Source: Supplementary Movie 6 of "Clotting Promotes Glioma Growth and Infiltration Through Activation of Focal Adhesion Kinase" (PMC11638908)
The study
The authors embed human glioblastoma cell lines and patient tumor cells in three-dimensional gels made of clotted plasma, purified fibrin or Matrigel (a basement membrane matrix), and compare how the cells behave in each.

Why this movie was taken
It is one of six live recordings of embedded glioblastoma cells; the other five show cells in fibrin. Here the cells are U87MG, a human glioblastoma line, in Matrigel on day 1 after embedding. No drug or gene knockdown is mentioned for this movie. It is a single grayscale panel, described as phase contrast, from an automated widefield microscope; there is no fluorescent marker. Cells lie at different depths in the gel, so some may be out of focus. The methods give one image every 10 min over 3 days; if every frame was kept, these 84 frames cover about 14 h, but this is not stated. No clock or scale bar is seen in the frames checked.

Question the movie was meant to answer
What do U87MG cells do in shape, position and number during the first day in Matrigel?

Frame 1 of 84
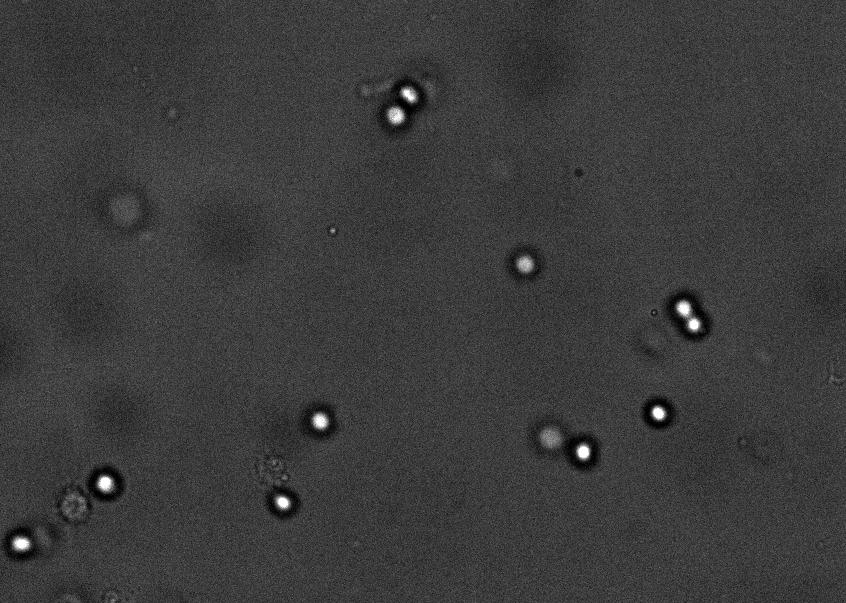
These are human glioblastoma cells held singly or in pairs within Matrigel, a soft, fine-meshed gel of laminin, collagen IV, nidogen and heparan sulfate proteoglycans. In other work, glioma cells grip laminin mainly through β1 integrins; actin-driven protrusions then extend, actomyosin pulls on these anchors, and proteases can widen the mesh. Without firm anchorage, cortical tension keeps a cell spherical. Fibrin, the study's main comparison, offers thicker fibres and different integrin sites, so this movie asks what the same cells do in a basement membrane matrix: spread, crawl, divide, or stay put.

At the start nearly all the cells are unspread. About ten are compact, rounded and strongly refractile, as expected of thick cells with intact membranes, and they show no clear protrusions. Rounding alone cannot separate resting cells from mitotic or dying ones. Two close pairs may be sisters from a recent division or cells embedded side by side. Next to the upper pair lies a faint, thin process, possibly an early protrusion, though it could belong to a cell at another depth. A few pale, granular bodies beside bright cells may be dying cells or debris, or flattened cells in another plane; later frames should help decide.

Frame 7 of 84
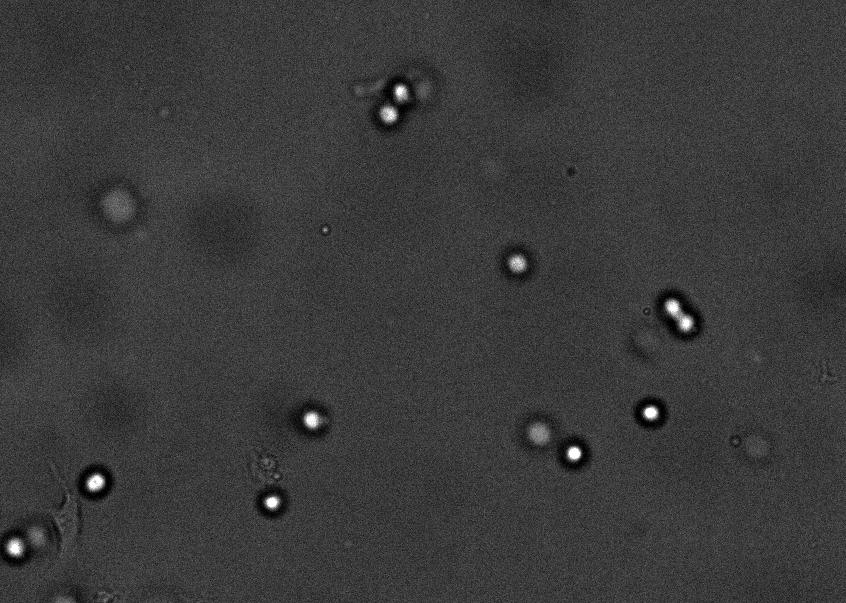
One cell breaks from the general rounding: the pale, granular body beside a bright cell at the lower left is alive and spreading. It first bristles with short spikes, then becomes angular, and within a few frames (roughly half an hour if every frame was kept) draws out into a thin spindle with a long, tapering process. This settles the earlier doubt about that body: it was not debris or a dying cell. The spikes fit filopodia probing for adhesion sites; integrin anchorage and actin-driven extension probably followed, with tension along one axis stretching the cell. Its flatness suggests it may have reached a stiff surface, such as the gel's base, rather than spreading within the Matrigel.

The refractile cells stay round and keep their relative positions, their small common shift being field drift. Neither pair separates clearly, and no division is seen. The other granular body, near the lower-middle bright cell, has not spread, so its state remains open.

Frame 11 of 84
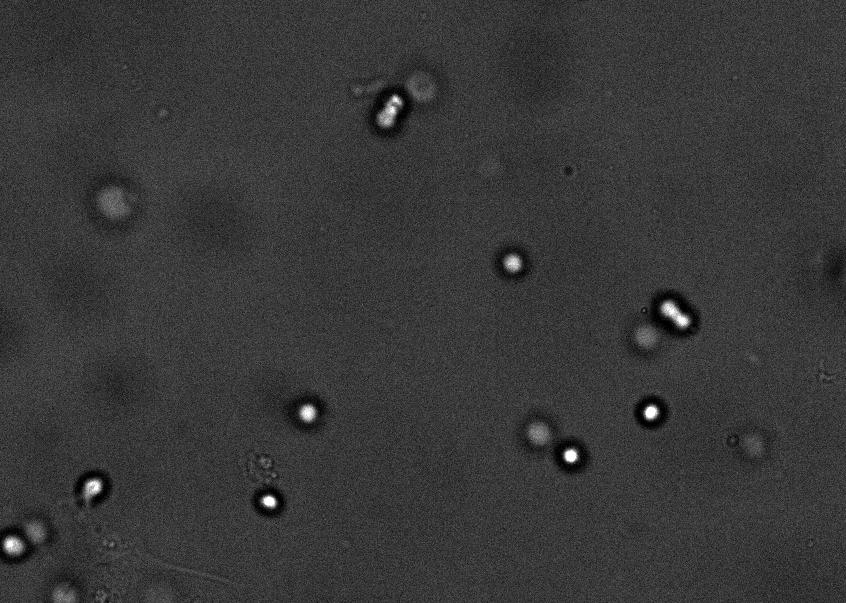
The flat cell is now spread across the space below its bright neighbour, with a granular body and one very long, thin process running away from it. If this is the same cell, it has shifted by a couple of rounded-cell diameters and re-extended along a new axis, probably by actin-driven protrusion and myosin contraction between integrin anchors. Nearly all of this appears between two consecutive frames, along with changes in several other cells, and then almost stops. A recording gap is the likeliest reason: the inert granular body stays equally sharp, which argues against a focus change, and the companion fibrin movie of the same cells jumps at the same frame. The step therefore gives no reliable speed, and later times are minimum values.

The bright neighbour has broken its round symmetry: it becomes a teardrop with a short process pointing toward the flat cell, which persists and suggests early polarization or attachment. The upper pair draws closer, one partner becoming indented and irregular, which fits adhesion or cortical remodelling rather than division; cell number shows no convincing rise. The other rounded cells remain unspread and in place, and the lower-middle granular body is still unchanged.

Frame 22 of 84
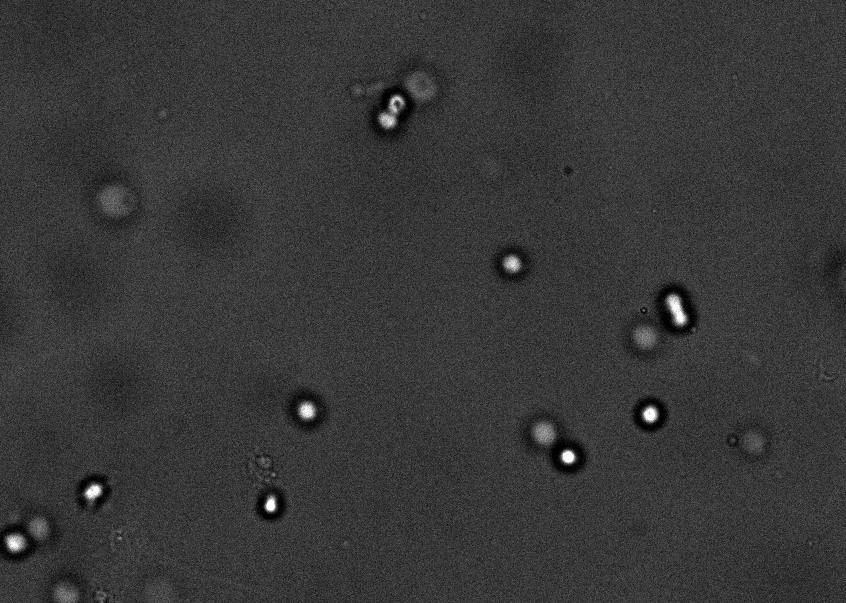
The cells are reshaping and turning against their neighbours rather than invading the gel. In the upper pair, the two bodies draw into one compact mass, then reappear as two, the upper one now ring-like. Because two bodies were present beforehand, this looks like partners rolling over each other in depth, not division. The right-hand pair first shows a sharper waist, then turns toward a steeper axis and smooths into a rod with little visible cleft. Adhesion, perhaps through N-cadherin, combined with cortical actomyosin could compact it this way. Nearby single cells stay unchanged, arguing against a focus shift.

At the lower left, the teardrop cell lengthens its process toward the flat cell, then pulls most of it back, leaving a stub on a lobed body. The persistence noted earlier was therefore temporary: attachment probably failed or was released. The flat cell fades too, through retraction or loss of focus. By the end, the lower-middle bright cell has developed a point toward the still unspread granular body. Other single cells remain round and in place, with no clear gain in number.

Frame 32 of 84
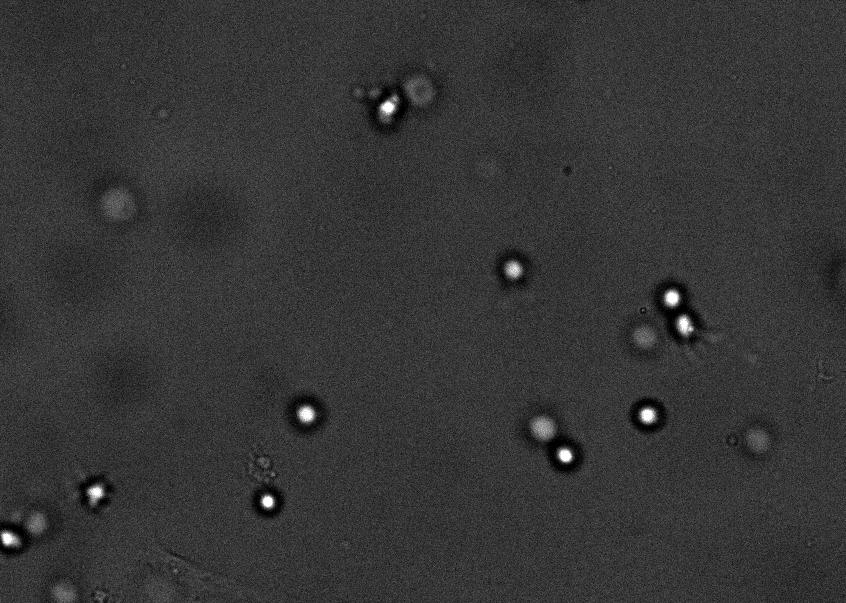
The right-hand pair comes apart, and one partner starts gripping its surroundings. The rod regains a waist, then resolves into two bodies with a clear dark gap; as they part, the lower cell puts out thin, branched processes on the side away from its partner. Actin-driven extension with new integrin anchors probably lets it pull on the matrix and strain the shared contact, though loosened adhesion could have come first. Two bodies were present from the start, so this is not evidence of a new division, and the compaction noted earlier was reversible.

The flat cell becomes the fastest mover. It regains a sharp, elongated edge and its nuclear region travels about three rounded-cell diameters away from its bright neighbour, after staying nearly still, so its fading was not lasting loss. The flat shape and ready crawling fit a cell gripping a firm surface.

The upper pair does the opposite of the right-hand pair: its ring-like partner shrinks into the outline of the other, leaving one tapered mass. At the lower left, the lobed cell now bears several short projections, as if probing without a settled axis. The lower-middle cell's point is gone, making it transient. Most single cells remain round and in place, with no clear gain in number.

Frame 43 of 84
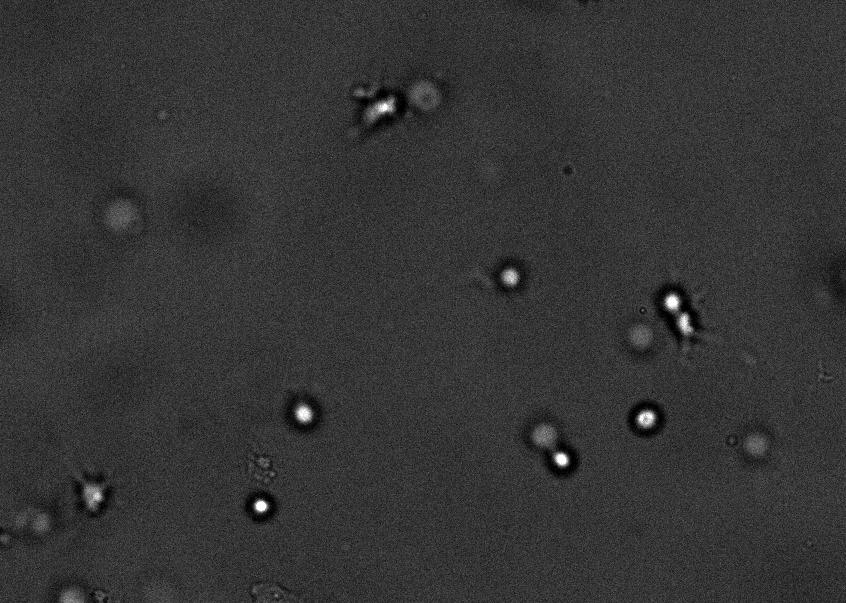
More cells are now probing the gel, but much of the probing is cyclic. In the right-hand pair, the branched processes vanish and the bodies draw into a compact rod within a few frames; thin processes then regrow, now on more than one side, and the waist reopens. This repeats the earlier compaction and loosening, fitting cycles of actin-driven extension, anchor release and actomyosin contraction. The previous parting was therefore also reversible.

The lobed cell at the lower left keeps a thin process pointing away from the flat cell's area, and its body becomes less refractile and star-shaped, which suggests firmer attachment and flattening. The upper mass stretches and grows spikes on the side away from the separate pale cell beside it. Its two original bodies cannot be told apart, so whether they overlap or hold tightly together stays open.

The flat cell crawls more than four rounded-cell diameters along the lower edge, trails a long tail that later disappears, and partly leaves the field. The refractile cell at the left margin elongates and slips out of the field too, leaving its pale neighbours behind, so a falling count here is exit, not death. The central cell gains a faint process; most others stay round, with no division seen.

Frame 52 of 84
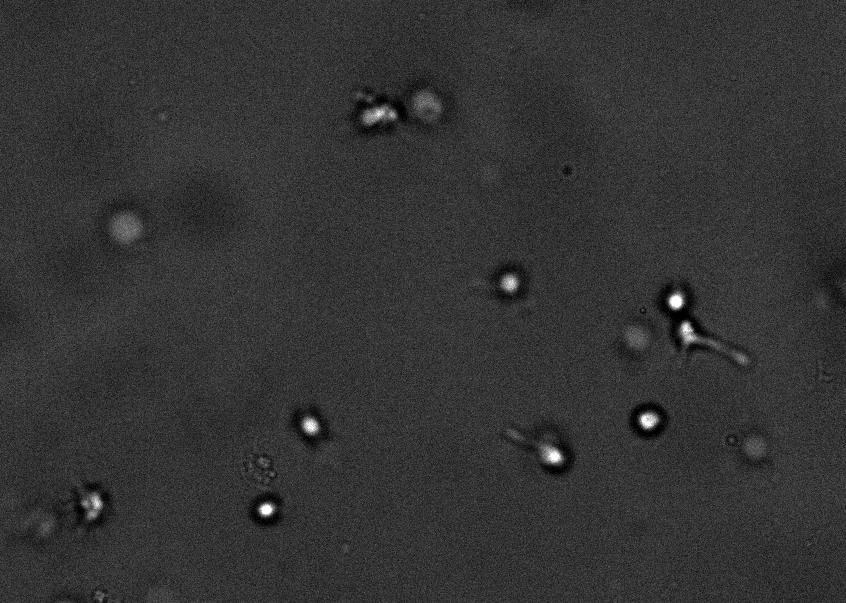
Two cells now move from probing with many fine processes to committing to one main protrusion. In the right-hand pair, the lower cell's side branches shrink while the process pointing away from its partner reaches a small, faint object that has lain at that spot since the start. The arm then thickens, and the object brightens, becomes the swollen tip and shifts about half a cell diameter toward the cell. This fits a branch that found a firm hold and is pulling on it, while cytoplasm, and probably bundled actin and microtubules, fill it and the other branches lose support. The gap to its partner widens again, but the body barely advances, so this is polarization more than migration. The partner raises fine processes on its far side and withdraws them.

In the lower pair right of centre, a similar blunt process grows across and beyond the pale neighbour, which slides over or under the bright cell and merges with its outline. Either cell could own the arm.

Elsewhere probing fails: the central cell extends processes on two sides, then withdraws most of them, and the upper mass shortens its spikes. The lower-left star-shaped cell loses its long process, which weakens the earlier reading of firmer attachment. Several pale cells with no visible process glide the same way while the inert granular body stays fixed, so the gel itself is probably creeping. The flat cell has left the field, and no division is seen.

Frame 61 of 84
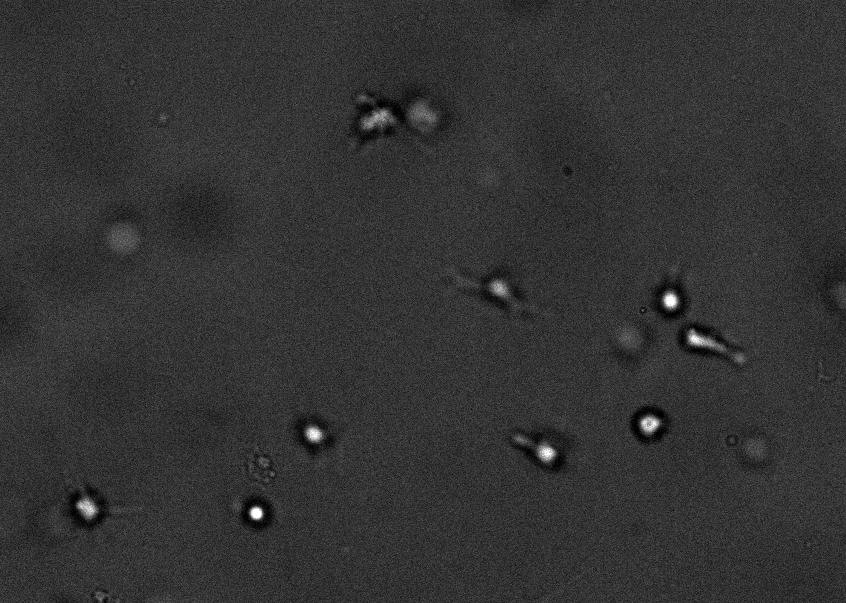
The polarized cell in the right-hand pair now turns its anchored arm into a short body movement. Its remaining rear branch disappears and a clear gap opens from its round partner early in the interval; the body then draws into the arm, making a shorter, thicker club while the swollen tip stays almost in place. This fits a firm front anchor with actomyosin contraction pulling in a released rear; in other work, U87 cells on narrow adhesive strips also move by actomyosin contraction [PMC3972233]. The step goes beyond the polarization seen earlier, though the advance is less than a cell length. The partner regrows fine processes on its far side.

The central cell, whose probing had failed, first rebuilds one process, then adds an opposite one late on as its body dims and elongates, probably held under tension between two anchors. The lower-left cell sends out a new long, thin process on a different side from the one it lost, with only faint spikes where the old one was, so it has changed axis rather than recovered its old hold. Elsewhere, the cell left of centre extends faint processes and largely withdraws them, and the blunt arm in the lower pair lengthens, then shortens. No division is seen.

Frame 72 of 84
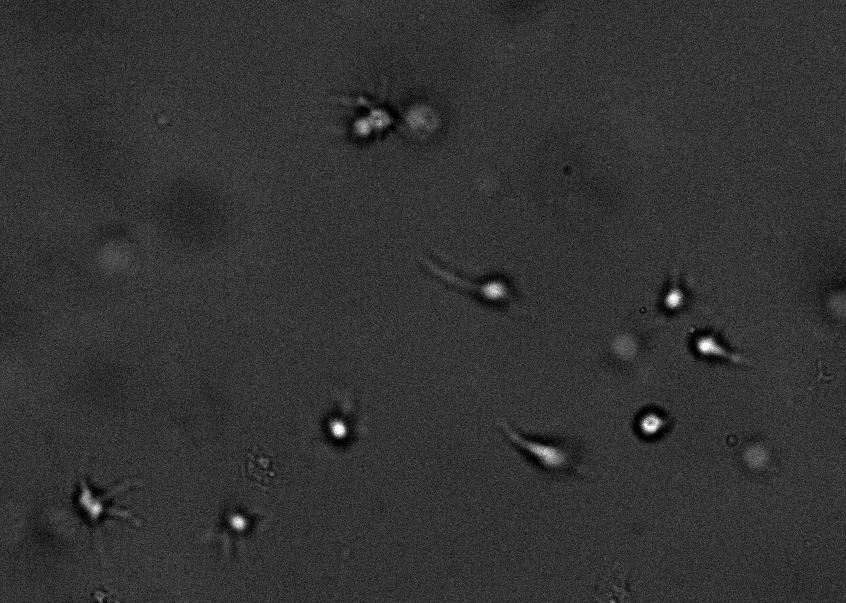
More cells now turn probing into small body movements, and former bystanders join in. The long-round lower-middle cell sprouts one fine process, then several, and shifts nearly a body width away from the granular body. The cell left of centre briefly broadens, rounds again and steps about one body width the opposite way. Opposite directions rule out drift or gel creep as the whole cause; actomyosin is probably pulling each body toward briefly held anchors. The granular body has stayed inert throughout, so dead material is increasingly likely.

The central cell loses one of its two opposed processes early, while the other lengthens into a single long arm, so that two-anchor tension gave way to polarity, with little body advance. In the lower pair, the dimmer, tapered outline builds as a pale rim shows on the side of the bright body opposite to where its pale partner began. This looks like two cells in line at different depths, though the bright one may also be spreading. The polarized right-hand cell draws slightly further into its shrinking arm and leaves a small bead behind its rear, while the lower-left cell branches more widely.

The upper mass ends with two rounded lobes; two bodies were there at the start, so these are probably the same partners showing separately again, not a division. A flat, granular body appears at the lower edge, possibly the departed crawler returning.

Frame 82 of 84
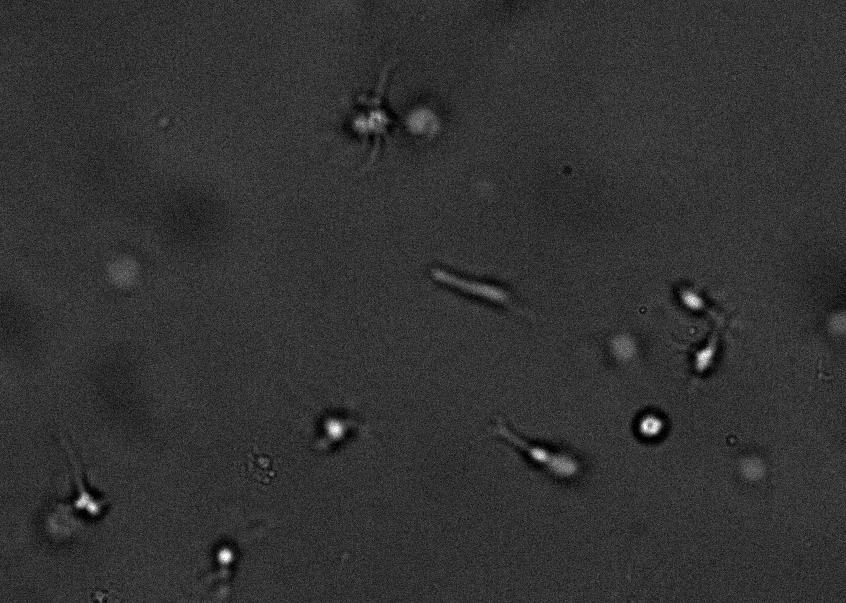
The cells now move in short steps and can abandon one axis for another, which makes their polarity plastic. The lower-middle cell dims and elongates as processes extend ahead of it, advances nearly two body widths further from the granular body, then rounds up again, leaving a thin stationary strand behind. This fits a mesenchymal-like cycle of protrusion, anchorage and actomyosin pulling. The central cell instead turns its bulbous body and thin arm into a nearly even rod. Its arm first brightens along its length, then its tip draws back by about a cell diameter while the rear stays in place, so the arm has probably loosened at the front and thickened with cytoplasm as it shortened.

The polarized right-hand cell loses its arm, becomes star-shaped, then re-elongates toward its partner, which has also stretched. Their processes converge, possibly restoring contact, so the earlier commitment was temporary. The lower-left cell prunes its branches to one long process as a pale neighbour comes to lie against it, while the upper mass grows opposed processes.

In the lower pair, the pale partner now stands clear on the opposite side of the bright body from where it began, so the two cells have passed each other at different depths. One long-round cell stays unspread, and no division is seen.

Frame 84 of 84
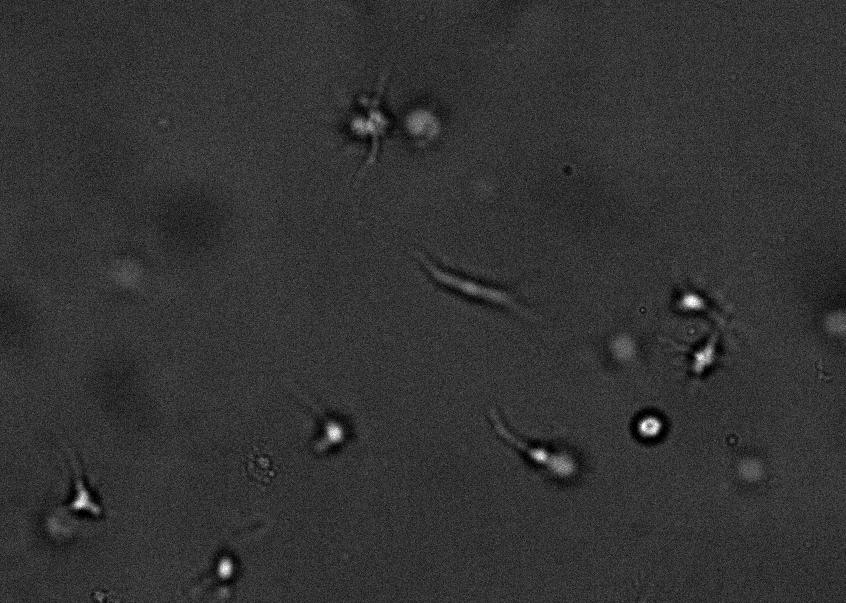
The central cell changes from a one-armed shape back to a bipolar one: its blunt rod grows a thin tip, then tapers at both ends into a slender spindle over two frames. Opposed anchors probably now stretch it between actin-driven extensions, so its polarity has switched from one arm to two without the body moving.

The lower-middle cell leaves its rounded phase, elongates and steps about half a body width further from the granular body, which stays inert. This supports the protrude-and-pull cycle. The cell left of centre drops its far-side process, puts out a fine one on the opposite side and thickens a blunt stub toward the granular body, while the lower-left cell's lobes sharpen into a three-pointed body. In the right-hand pair, the processes still converge, but the lower cell is star-shaped again.

By the end, most in-focus cells have processes, yet one remains round. Net displacement is uneven: relative to the granular body, the lower-middle cell has gone about four rounded-cell diameters, the central cell about two and the left-of-centre cell one to two, while the round cell has been carried by less than one, probably with the creeping gel. No division was seen, so number appears stable apart from cells leaving the field. In Matrigel, these cells mainly probe reversibly, with short steps rather than sustained invasion.

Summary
U87MG cells begin rounded in Matrigel, probably because cortical tension outweighs weak anchorage. Protrusions then test the matrix; where integrins hold, actomyosin probably stretches the cell or pulls its body forward, and where they fail, the process retracts. Times assume 10 min per frame and are minimum values after frame 7, where a recording gap is likely.

At 0 h nearly all in-focus cells are round. By about 1 h (frame 7) one flat cell spreads, perhaps on a stiffer surface; a flat cell crawls several cell diameters from frame 22 and leaves the field by about frame 48. Around 3.5 h (frame 22) pairs compact and turn while most singles stay round. From 5 to 7 h (frames 32–43) fine processes spread through several cells, but many are withdrawn. From 8.5 to 12 h (frames 52–72) some cells commit to one thick arm and bodies shift in short steps. By about 14 h (frame 84) the central cell is a bipolar spindle, others are branched or tapered, and one is still round.

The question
Partly answered. Shape is clear: rounded cells (frame 1) become branched, one-armed or spindle-shaped (frames 43, 72, 84), mostly reversibly. Position is mixed: after allowing for field drift, the lower-middle cell moves roughly four rounded-cell diameters from the inert granular body by frame 84, mostly after frame 43. The central cell shifts about two and the left-of-centre cell one to two. Part of this is not migration: from about frame 30, several process-free bodies at different depths glide the same way, so the gel probably creeps and carries cells with it. It carries the round cell by less than one diameter but some pale, out-of-focus bodies by two or more. Number shows no convincing rise and no division was recognized; one refractile cell and the flat cell leave the field, and overlap and focus limit counting. In the companion day-1 fibrin movie several cells already have long, branched processes by frames 8–12, when nearly all embedded cells here are bare. That suggests slower activation in Matrigel, but it compares one field with one field.

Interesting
1. Embedded cells activate after hours and unequally; one refractile cell only briefly raises a small point (frames 61–67) and never spreads. They may need time to build adhesions or soften the matrix locally, and the holdout may be quiescent, dying or poorly anchored. The delay is well supported, its cause is not. Test with a viability dye, a cell-cycle reporter, β1-integrin blockade and protease inhibition.

2. The right-hand pair repeatedly compacts and loosens, parts, then sends converging processes (frames 22, 43, 72, 84). Its lower cell commits to one arm just as that arm reaches a small object present since frame 1, which then moves about half a cell diameter toward the cell (frames 47–52). This fits traction through a firm hold, competing with contact between the partners. I am confident of the cycles and of the object's shift, but not of what the object is or of final contact. Test with labelled membranes in confocal stacks, N-cadherin knockdown and bead tracking of matrix strain, which would also measure the gel creep.

3. The central cell's long arm draws back into a rod, which then becomes a bipolar spindle (frames 79–84), perhaps because one anchor slips and a second takes hold. The shape change is clear; the mechanism is a guess. Test with actin and paxillin reporters, and laser cutting of one process to reveal tension.

